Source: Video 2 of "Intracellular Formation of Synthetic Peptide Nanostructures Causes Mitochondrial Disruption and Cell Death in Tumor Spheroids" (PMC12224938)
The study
The authors add synthetic peptide precursors (iso peptides) to cultured human cancer cells. The precursors carry a cell-penetrating TAT sequence and a group cleaved by glutathione, and are designed to convert inside the cell into linear peptides that can self-assemble. The authors test where the peptides go and how cells respond.

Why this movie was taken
It is part of the work on mitochondrial structure. Living MDA-MB-231 triple-negative breast cancer cells, already expressing CellLight Mitochondria-RFP (magenta, mitochondria), were treated with 50 µM of iso peptides 1a and 1b mixed 5:1. Peptide 1b carries the dye Coumarin 343 (cyan), so cyan shows labelled peptide, whether or not it has converted or assembled. Single panel, confocal live imaging. The printed clock (h:min:s) runs from 0 to about 2 h, with roughly 122 distinct images, so about one per minute. The exact moment of peptide addition relative to clock zero is not stated. Scale bar 10 µm.

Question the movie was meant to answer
Do the shape and arrangement of the mitochondria change during peptide treatment, and if so how, when, and in what relation to the peptide signal?

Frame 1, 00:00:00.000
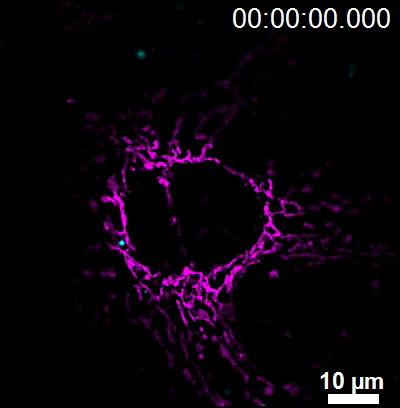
This MDA-MB-231 cell holds a connected, mostly tubular mitochondrial network, and the movie asks whether that network keeps its shape as peptide enters. Mitochondria-RFP shows long, branched tubules, some closed into loops, wrapping a large unlabelled space that is most likely the nucleus. A thin mitochondrial strand crosses this space, perhaps lying in a nuclear groove or over its surface. From the perinuclear network, tubules run in roughly parallel files into the cell's extensions, as expected if they lie along microtubules. The peripheral ones are dimmer and blurred, probably partly out of the focal plane, so their short appearance is weak evidence of fragmentation.

In mammalian cells generally, mitofusins and OPA1 fuse mitochondria while DRP1 divides them. Damage, loss of membrane potential or calcium overload can shift that balance toward fragments or swollen rings.

The Coumarin 343 peptide is so far confined to a few puncta: one bright spot against the perinuclear mitochondria, a fainter one nearby, and others that may lie outside the cell. TAT cargo often enters by endocytosis, so the spots by the network could be endosomes, but surface-bound aggregates are equally possible. With so little peptide signal, this frame serves as a near-baseline, though peptide may already have been added.

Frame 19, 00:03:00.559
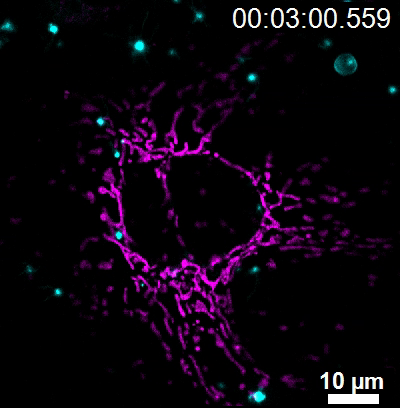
The labelled peptide is accumulating quickly while the mitochondria remain largely tubular. Within the first minute, the few faint Coumarin 343 puncta are joined by many more. Most then brighten, and the spot beside the perinuclear mitochondria enlarges. This suggests peptide was added close to clock zero, though puncta beyond the visible mitochondrial network mean that not all of this is uptake. Some puncta carry faint threads, which may be cell protrusions or retraction fibres binding the cationic TAT sequence, or elongated peptide assemblies; their shape alone cannot show conversion.

Away from this network, an initially irregular patch rounds into a hollow, peptide-rimmed body about 4–5 µm across by three minutes, perhaps a membrane bleb or swelling vesicle. A weak peptide signal also appears among the perinuclear mitochondria, possibly early internalisation.

One mitochondrial loop beside the nucleus opens into branches and the thin strand nearby looks more beaded, but most branches persist. This is compatible with ordinary remodelling, and small focus shifts could contribute; there is no network-wide fragmentation yet.

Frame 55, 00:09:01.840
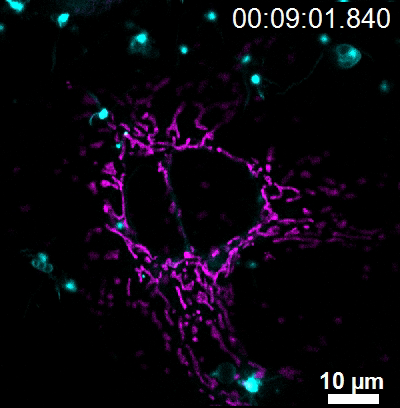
Labelled peptide is now building up inside the cell as a diffuse signal as well as spots, while the mitochondrial network stays tubular. Over several minutes, weak Coumarin 343 fluorescence rises between the perinuclear mitochondria, most clearly in a pocket they enclose, and along the nuclear margin. It could be cytosolic peptide or peptide on ER or Golgi membranes; its location cannot show glutathione cleavage or assembly. The nuclear interior remains dark. Peptide also follows the mitochondrial strand across it, favouring a cytoplasmic cleft between two nuclear lobes, or two nuclei, over a strand lying on the surface.

Peptide-bearing threads become more evident outside the network. The hollow body elongates, pinches into a dumbbell, then becomes rounded and internally divided, suggesting a soft membrane compartment rather than a rigid assembly. Other hollow bodies form beside bright puncta, perhaps as bound peptide perturbs protrusions or cell remnants.

A mitochondrial branch beside the nucleus curls into a loop, but the main tubules persist: local remodelling, without general fragmentation or swelling despite rising peptide.

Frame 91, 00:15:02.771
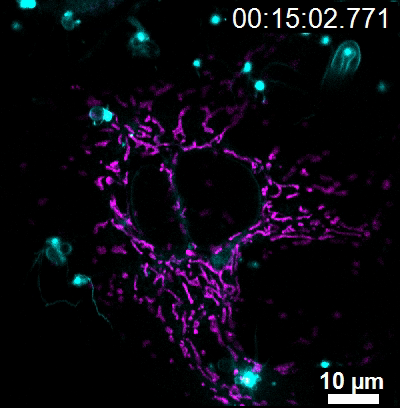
Labelled peptide is now spreading onto internal membranes, while the mitochondrial network starts to lose a few connections. Coumarin 343 gradually marks a thin line along the nuclear margin, clearest around the smaller lobe, and strengthens in the cleft and the juxtanuclear pocket. A continuous rim fits the nuclear envelope and connected ER better than free cytosolic peptide alone, and further supports two lobes or nuclei; their interiors stay dark. Meanwhile the punctum in a mitochondrial fork beside the nucleus fades into a diffuse patch, perhaps peptide escaping an endosome, though dispersal or movement out of focus is possible.

The long tubule above that fork thins from about 11 minutes and is largely lost from view by 15, and a gap opens in the arc over the larger lobe. Fission or retraction could explain both, as could focal drift. Most tubules persist, without general swelling.

Outside the network, hollow bodies enlarge, one stretching into a hood with internal strands, suggesting continued deformation of peptide-coated membranes.

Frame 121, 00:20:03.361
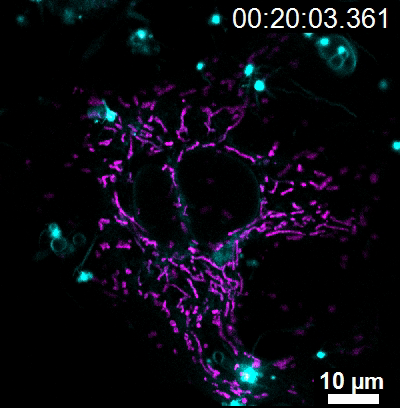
The mitochondrial network is segmenting around the nuclei and along the side extension, and labelled peptide now gathers along the mitochondria themselves. In the side extension, a loop and its branch give way to short rods; the arc over the larger lobe reads as several aligned pieces, and the long tubule beside the smaller lobe is left as separate parts. Around the nuclei, the length-weighted mean of connected pieces has fallen from about 18 µm at 9 minutes to about 6 µm, while the lower network stays near 17 µm. Fission is likely, though a sharpening focus also separates tubules that earlier blurred together. The rods stay thin, so there is no general swelling.

In the side extension, peptide signal on mitochondria is about five times that of the cytoplasm beside them. None was detectable there at time zero, which argues against RFP bleed-through; this resolution cannot tell mitochondrial surface from matrix. Peptide also brightens the mitochondria-poor juxtanuclear pocket, perhaps Golgi or recycling endosomes. The nuclear interiors remain dark.

Around the cell, the hooded body closes at about 19 minutes into an oval holding smaller vesicles, and a 2 µm ring resolves beside the bright lower cluster. A thread from that cluster changes direction within minutes, behaving like a flexible filament or membrane tether.

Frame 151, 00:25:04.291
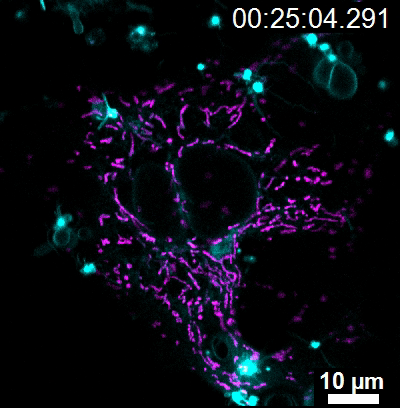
Peptide-coated membranes are swelling into larger compartments, while the mitochondria segment a little further and stay thin. Beside the bright cluster in the lower extension, the small ring gives way by 22 minutes to a broad, faintly labelled dome. A dark-lumened vacuole about 3–4 µm long is clear within it by 25 minutes. Mitochondrial tubules cross the dome without being pushed aside, so it is probably a surface bleb above or below them; a macropinosome could also explain the vacuole. The separate oval body outside the network likewise reorganises, its small inner vesicles replaced by two large chambers sharing a wall, consistent with vesicle swelling or fusion.

In the side extension, parallel tubules now read as shorter rods and dots, and a branch loses its visible link to the arc over the larger lobe. Fission is plausible, but the extension tips shift inward by about 1–2 µm, so retraction or refocusing may contribute. The lower network remains tubular, although peptide haze there increases, so segmentation does not simply follow local peptide signal.

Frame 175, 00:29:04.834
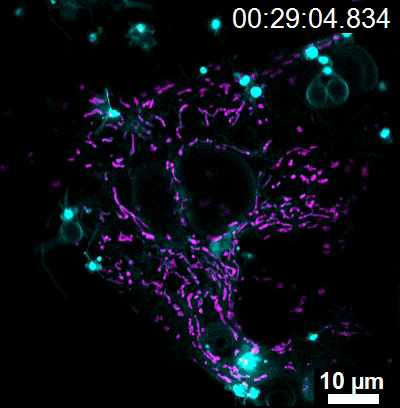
The mitochondria of the lower extension are now segmenting too, while peptide-coated membranes outside the network behave like fluid, adhering vesicles. Since 25 minutes the connected length of the lower network has roughly halved, from about 15 to 8 µm, and its mesh reads as separate thin rods and tubules; focus stays fairly steady, so fission is a good guess. Peptide signal keeps rising along these mitochondria, well above the cytoplasm between them. There is no network-wide swelling.

The peptide haze now reveals a thin sheet of cytoplasm joining the side and lower extensions. A round, roughly 10 µm gap in it is as dark as the medium, so it is probably an opening in the sheet, though a vacuole is possible. The nuclear interiors carry a faint signal, about a third of that between mitochondria, part of which may be haze from cytoplasm above and below.

At 26 minutes the two-chambered body holds a round vesicle below smaller compartments; it becomes a four-chambered foam by 27 and two main lobes with a small third chamber by 29. Septa meeting like soap films suggest tension-driven rearrangement, although rotation through the focal plane could contribute. A larger, faint dome appears behind it by 28 minutes. A file of mitochondria toward the attached peptide beads suggests that these bodies sit on a thin cell process.

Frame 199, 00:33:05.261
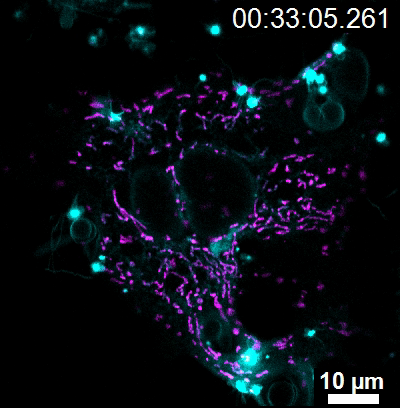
The cell is drawing its edges inward, and its mitochondria are moving with them. The thin process carrying the peptide-coated vesicles slides toward the nucleus by about 4 µm, mostly after 30 minutes, while the nearby cell margin retreats by about 2 µm and the juxtanuclear peptide pocket barely moves. Attached peptide clusters on several sides also shift inward, so this is convergence rather than simple stage drift. Actomyosin contraction or weakened adhesion are plausible causes; no actin or adhesion marker is present to decide between them. Curved, peptide-bearing threads become more visible beside the nuclear side opposite the extension, perhaps slackened retraction fibres.

The vesicle hanging from the process keeps its two main lobes, their shared partition and a small third chamber while it is carried inward, so its membranes survive the pull.

Mitochondria remain thin rods and tubules, and peptide signal along them continues to rise. The arc over the larger nuclear lobe loses most of its RFP but stays visible in the peptide signal. Movement out of focus should dim both labels, so this part of the network may be losing matrix RFP, although its shape is harder to judge as it dims.

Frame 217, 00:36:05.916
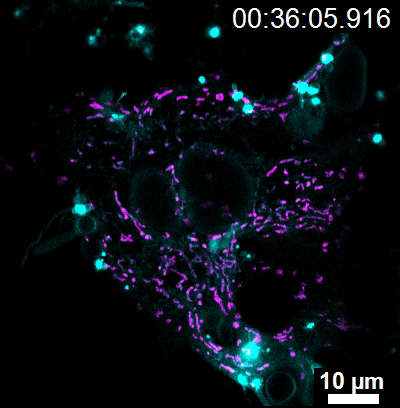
The cell margin keeps contracting, and its mitochondria are now mostly short, thin pieces. The connected length in the lower network falls to about 5 µm, from about 8 µm at 29 minutes, although single tubules several micrometres long survive. The process carrying the vesicles retreats by another 2–3 µm, drawing its mitochondrial file and peptide clusters inward, while the nuclei and juxtanuclear peptide pocket stay nearly fixed. The dark gap between the lower extension and the thin sheet of cytoplasm is now a closed, round outline about 10 µm across.

Near the margin, a mitochondrion rounds into a ring about 1.5 µm across by 35 minutes. It may be a curled tubule or a swollen mitochondrion whose matrix-targeted RFP lies around a dark centre. In the side extension, two neighbouring rods become one continuous curved tubule by 36 minutes. Fusion is possible, though end-to-end alignment would look similar.

A few mitochondria beside the larger nucleus begin to lose RFP while peptide signal on them still rises, the first sign that single mitochondria change composition as well as length.

The two-lobed vesicle retains its partition until 35 minutes, then loses both rim and partition to diffuse peptide haze, through collapse or movement out of focus. The neighbouring large dome persists, so these membranes do not fail together.

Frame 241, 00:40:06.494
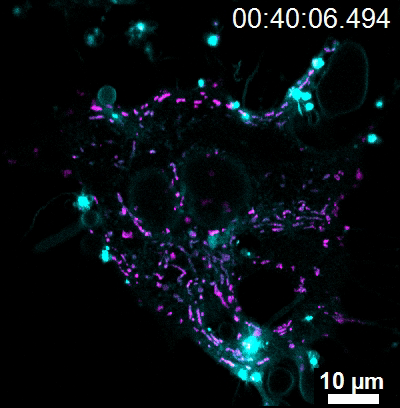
Mitochondria beside the larger nucleus and in the side extension are losing RFP while keeping their peptide signal. Between 36 and 40 minutes, RFP in the side extension falls by about a third, yet the peptide pattern along the same rods hardly changes. Focus loss should dim both labels, and bleaching should not spare the mitochondria in the nuclear cleft and at the outer margin, so the matrix marker is probably leaking, degrading or being quenched in some mitochondria before others. The rods themselves stay thin and have become shorter, with a connected length near 3 µm in the lower network, although dimming exaggerates this.

The contracting margin throws out more blebs and threads. Between the attached peptide clusters the edge pulls into a tighter, smooth arc with its mitochondrial file. From 37 minutes a thread extends outward there, reaching about 10 µm by 40; a retraction fibre, a growing peptide filament or an existing thread entering focus would look the same. Toward the smaller nuclear lobe, a faint patch resolves into a round, filled body about 3.5 µm across, probably a bleb. Where the two-lobed vesicle had become haze, a looped membrane and then a broad, dark, thin-rimmed compartment appear, so the haze was more likely the cap of a large bleb.

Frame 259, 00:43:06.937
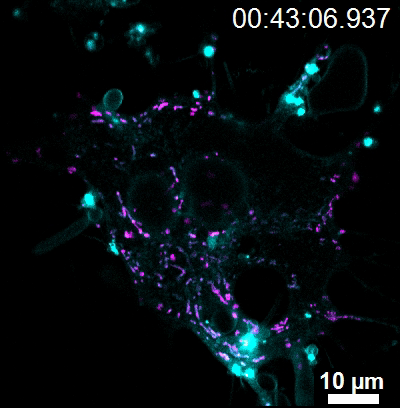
Individual mitochondria are exchanging a mainly RFP signal for a mainly peptide one while the cell keeps contracting. In the side extension RFP falls by about half from 40 to 43 minutes, but the peptide pattern along those rods falls by only about a sixth. A hook-shaped mitochondrion at the rim of the dark gap shows it best: its RFP drops by more than half as its peptide signal rises by about half, with no visible swelling. Mitochondria in the nuclear cleft, at the outer margin and on nearby remnants keep their RFP, so uniform bleaching or a general focus change cannot explain this. Leakage or quenching of matrix RFP is a reasonable guess. In HeLa cells, a mitochondria-targeted self-assembling peptide fragmented mitochondria and released a matrix protein (PMC5479829); assembly is not shown here.

Attached peptide clusters on opposing margins move inward by about 1–2 µm. One bead is now visibly tied to the margin by a taut thread bearing small Mitochondria-RFP spots, so this one is probably a cell-derived retraction fibre. The separate thread outside the arc swings and loses its visible base, so its nature remains open.

The bleb near the smaller lobe shows a thin rim around a dimmer interior, and the lower vacuole widens from about 3 to 4–5 µm; swelling or a different optical section could explain either.

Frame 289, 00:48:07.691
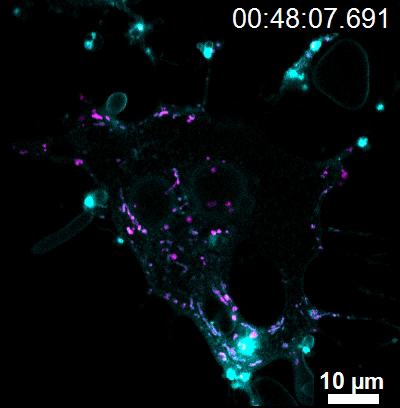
Mitochondria in the lower and side extensions continue to lose RFP as the cell pulls away from its vesicle-bearing process. In the lower extension RFP falls by about two thirds between 43 and 48 minutes, but peptide still outlines many of the same short rods and falls by only about a quarter. In the side extension both labels now fade, so there movement out of the plane adds to the RFP loss. The mitochondria in the nuclear cleft stay bright, and a few tubules survive.

The peptide-marked bridge to the process fades by about 46 minutes, and the process then moves outward by nearly 5 µm, mostly in the last two minutes. This reverses its earlier inward slide, so it was probably stretched between the cell and a distal anchor and recoiled when the link thinned or broke. Its large bleb persists as a closed, thin-rimmed compartment.

The side-extension margin hollows inward by about 4–5 µm between taut threads. The dark gap in the thin sheet joins a smaller one above it and lengthens from about 9 to 15 µm. Its interior is as dark as the medium, which favours an opening through the thinning cell over a giant vacuole. The larger nuclear section shrinks while its interior approaches the cytoplasm in peptide signal; rounding could add haze from above and below.

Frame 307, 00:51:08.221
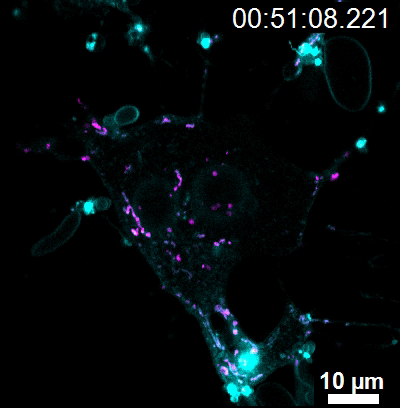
The contracting cell is thinning into separate parts. The strip of cytoplasm between the dark gap and the hollowed side margin fades to a faint line by 50–51 minutes, leaving the gap almost open to the outside, as expected for an opening through the thinning cell. The lower extension, with its peptide clusters and mitochondria, moves about 3 µm away from the nuclei, which shift far less, so it is probably drawn toward its distal anchor as links to the cell body weaken.

The vesicle-bearing process keeps recoiling: its inner peptide cluster travels about 5 µm outward and packs against the other, mostly by 50 minutes. A small thin-rimmed bleb is visible there at 51, suggesting slack membrane is rounding up.

In the body above the lower extension, RFP fades a little further while peptide still marks short rods and a curved tubule, so the RFP-labelled population understates how many mitochondria remain. One ring beside the bright peptide cluster persists throughout, so swelling or a stable closed loop is possible here, while thin tubules survive next to it and in the nuclear cleft.

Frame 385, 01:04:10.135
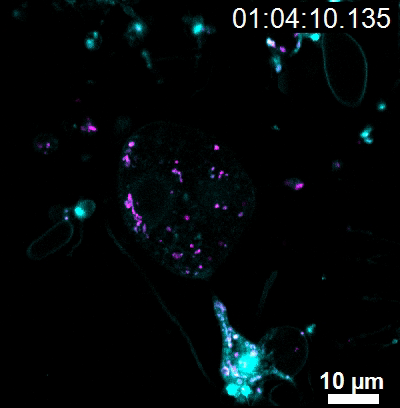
The contracting cell has rounded up and pulled free of most of its extensions, leaving membrane and mitochondria behind. The side-extension margin retreats by about 11 µm between 51 and 62 minutes, then nearly stops as the body settles into a smooth oval. The neck to the lower extension narrows to a strand by 59 minutes, and by 64 a gap of several micrometres separates them in this plane. Failing adhesion under cortical tension is likely. The lower extension keeps its bright peptide and mitochondria, while a dark, thin-rimmed compartment about 9 µm across forms beside it, probably a bleb.

Retraction fibres break into separate bodies carrying trapped mitochondria, as tensed membrane tubes can. A long peptide-marked thread follows the retreating margin, probably a trailing fibre, though a peptide filament is possible.

Mitochondria in the body are now mainly dots and short rods. One tubular cluster and the cleft strand persist, and a rounder cell yields shorter cross-sections, so true fission remains uncertain.

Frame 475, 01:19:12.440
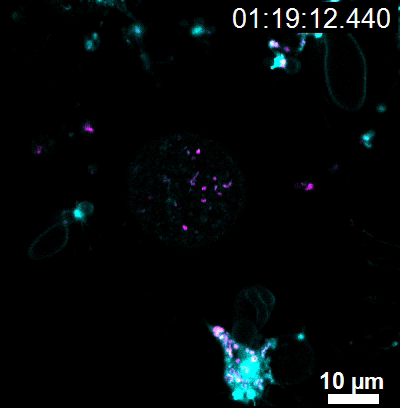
The detached cell body finishes rounding, and the fragment it left behind contracts and blebs on its own. Its oval section shrinks from about 26 × 31 µm to a circle about 23 µm across. The nuclear outlines fade, yet nearby remnants stay sharp, so the rounded cell has probably lifted and this plane now cuts a cap of it. Cortical tension without spread adhesions would explain this; death cannot be judged without a viability marker.

In the lower fragment, the torn neck recoils by about 6 µm, mostly before 71–74 minutes, and packs its mitochondria into a rounded cluster at the tip. From 76 minutes faint membranes appear beside it, resolving by 79 into a partitioned bleb about 12 µm long.

The body's last large tubular cluster persists to 71 minutes and is gone from this plane by 74, leaving dots, a rounded mitochondrion just over 1 µm wide (until at least 74 minutes) and a few short rods. True fission remains inseparable from the changed section. The trailing thread bends, shifts and then disappears, consistent with a flexible, loosely held fibre.

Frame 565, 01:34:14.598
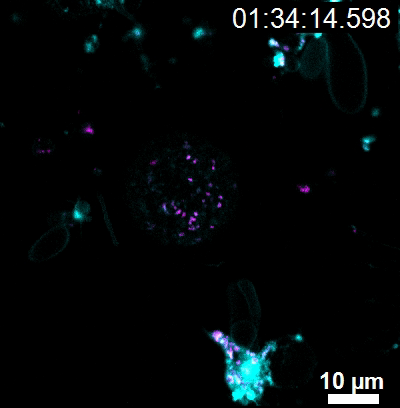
The detached cell body has reached a steady rounded state, while its mitochondria keep changing position inside it. Its section holds at about 22–23 µm, yet dots and short rods occupy a new pattern at each look and spread from mainly one half to most of the section by 89 minutes. Cytoplasmic churning or rolling of a loosely attached cell could explain this. Curved rods up to about 2 µm appear at 84–89 minutes, so elongated mitochondria remain, without general swelling. Retained Mitochondria-RFP does not show that they still respire.

Near the upper peptide cluster, a uniformly labelled body emerges after 84 minutes and reaches about 5 × 8 µm, beside the dark-lumened bleb. It may be a bleb filled with peptide-bearing cytoplasm, or one cut near its cap.

The lower fragment's partitioned bleb fades to a small compartment by 89 minutes, then a long loop reappears, suggesting collapse and re-extension or movement through focus. A fairly straight, 10 µm thread drifts and rotates free of the body; a shed membrane tube and a peptide assembly are both possible.

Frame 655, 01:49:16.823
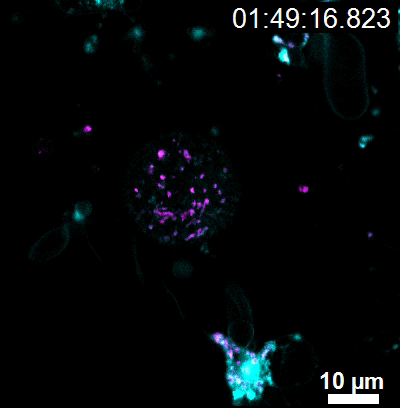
The detached cell body stays round at about 22-23 µm across, and it still contains elongated mitochondria. Dots keep changing position, but from about 41 minutes past the hour a group of curved rods and short tubules recurs in the half facing the lower fragment, some reaching about 3-4 µm by 01:49. The earlier dot-dominated views were therefore probably partly cross-sections, and conversion to small fragments is incomplete; fusion could also lengthen these mitochondria. One rounded mitochondrion about 1.5 µm wide appears at 01:49, too isolated to indicate general swelling. Peptide signal within the body remains weak.

Outside it, the uniformly labelled body beside the upper bleb fades to haze after about 01:41, suggesting collapse, merging with its neighbour or movement out of focus. A new, evenly labelled body about 4 µm wide emerges below the cell from 01:44, possibly a shed bleb. Flexible threads come and go around it, their nature unresolved.

The lower fragment has stopped contracting and holds its mitochondria; only its attached bleb fades and returns.

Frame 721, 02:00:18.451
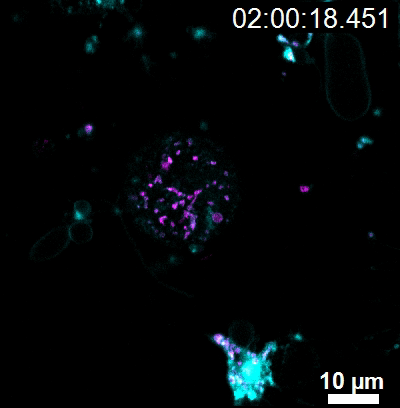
The detached cell body stays round at about 22-23 µm, and at least one strongly rounded mitochondria-labelled body now appears in it. Faint at 01:52 and clear from about 01:53, this body is about 2 µm wide and persists to the end beside a growing peptide patch. It may be a swollen mitochondrion or one enclosed in a degradative compartment; contact with peptide does not establish cause. Tubules several micrometres long persist nearby, with one oblique strand recurring from 01:50 onward, so neither swelling nor fragmentation is universal. The compact, rounded mitochondrion of 01:49 becomes an irregular, then curled shape, so it was probably a folded tubule or cluster.

Outside, a thin-rimmed bleb about 4-5 µm wide emerges beside the left-hand remnant's older ones by 01:56, while the lower fragment's long loop fades, leaving its round compartment.

Over two hours, peptide gathered along mitochondria by 20 minutes, the network had broken into short pieces by about 36, and many of these lost RFP by about 48, all before the cell detached. The body's retained RFP therefore shows only the mitochondria that kept their marker in this plane. Without an untreated control here, a peptide cause remains unproven.

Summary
This MDA-MB-231 cell takes up labelled peptide, its mitochondrial network breaks into short pieces, many of these lose RFP, and the cell contracts and tears free of its extensions. At 0 min, mitochondria form a mostly tubular network around a two-lobed nucleus or two nuclei. Peptide puncta multiply within 3 min; by 9–20 min peptide marks the nuclear rim, a juxtanuclear pocket and the mitochondria themselves. Segmentation appears first around the nuclei and in the side extension, then in the lower network (25–36 min). The margins move inward from about 30 min while peptide-coated blebs swell. From about 36 to 48 min many peripheral mitochondria lose RFP but still carry peptide. Links to the extensions then fail; by 64 min the body is cut off in this plane from a peptide-rich fragment that keeps its own mitochondria. The body is round by 79 min and stays so to 2 h, containing dots, some tubules and one rounded body about 2 µm wide. Cortical tension with failing adhesion probably drives detachment; neither was measured.

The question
Largely answered for this cell. The order is: peptide accumulates (3–9 min), gathers along mitochondria (15–20 min), connections are lost (from 9–20 min near the nuclei, 25–36 min below), RFP is lost (36–48 min), then the cell rounds (51–79 min). In the lower network, connected length falls from about 15 µm at 25 min to 8 µm at 29 and 5 µm at 36, before detachment and with RFP still bright. The earliest changes are less certain, because focus sharpened then. Tubules at 2 h show that fragmentation is incomplete, and general swelling is not seen. Segmentation follows the peptide in time, but one cell without an untreated or light-exposure control cannot show that peptide, or its assembly, caused it. Light matters: a different dye on TAT made membranes bleb and cells shrink when illuminated (PMC3056768).

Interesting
1. Single mitochondria lose RFP while their peptide signal holds or rises, one after another, and mitochondria in the nuclear cleft keep theirs. I am confident of the pattern, which argues against bleaching or focus alone. Leakage of matrix protein, degradation or quenching could explain it; a self-assembling peptide released matrix protein in HeLa cells (PMC5479829). In Supplemental Video 3 of this study, two cells that gain peptide also lose a mitochondria-patterned label. TMRM, a second matrix marker and a non-cleavable precursor would test it.

2. Peptide marks the nuclear rim and leaves the interior dark at 20 min, but by 40 min the interior carries roughly 40% of the cytoplasmic signal. Slow entry or haze from a thickening cell could explain this; Z-stacks would tell. A thin cytoplasmic sheet also opens around a dark gap before tearing.

3. Large, thin-rimmed, dark-lumened compartments swell and divide internally, and some persist to 2 h; detached fragments keep mitochondria. The compartments may be blebs or osmotically swollen vesicles. Membrane and actin dyes, blebbistatin, viability markers and unilluminated controls would show what they are and whether the parts are alive.

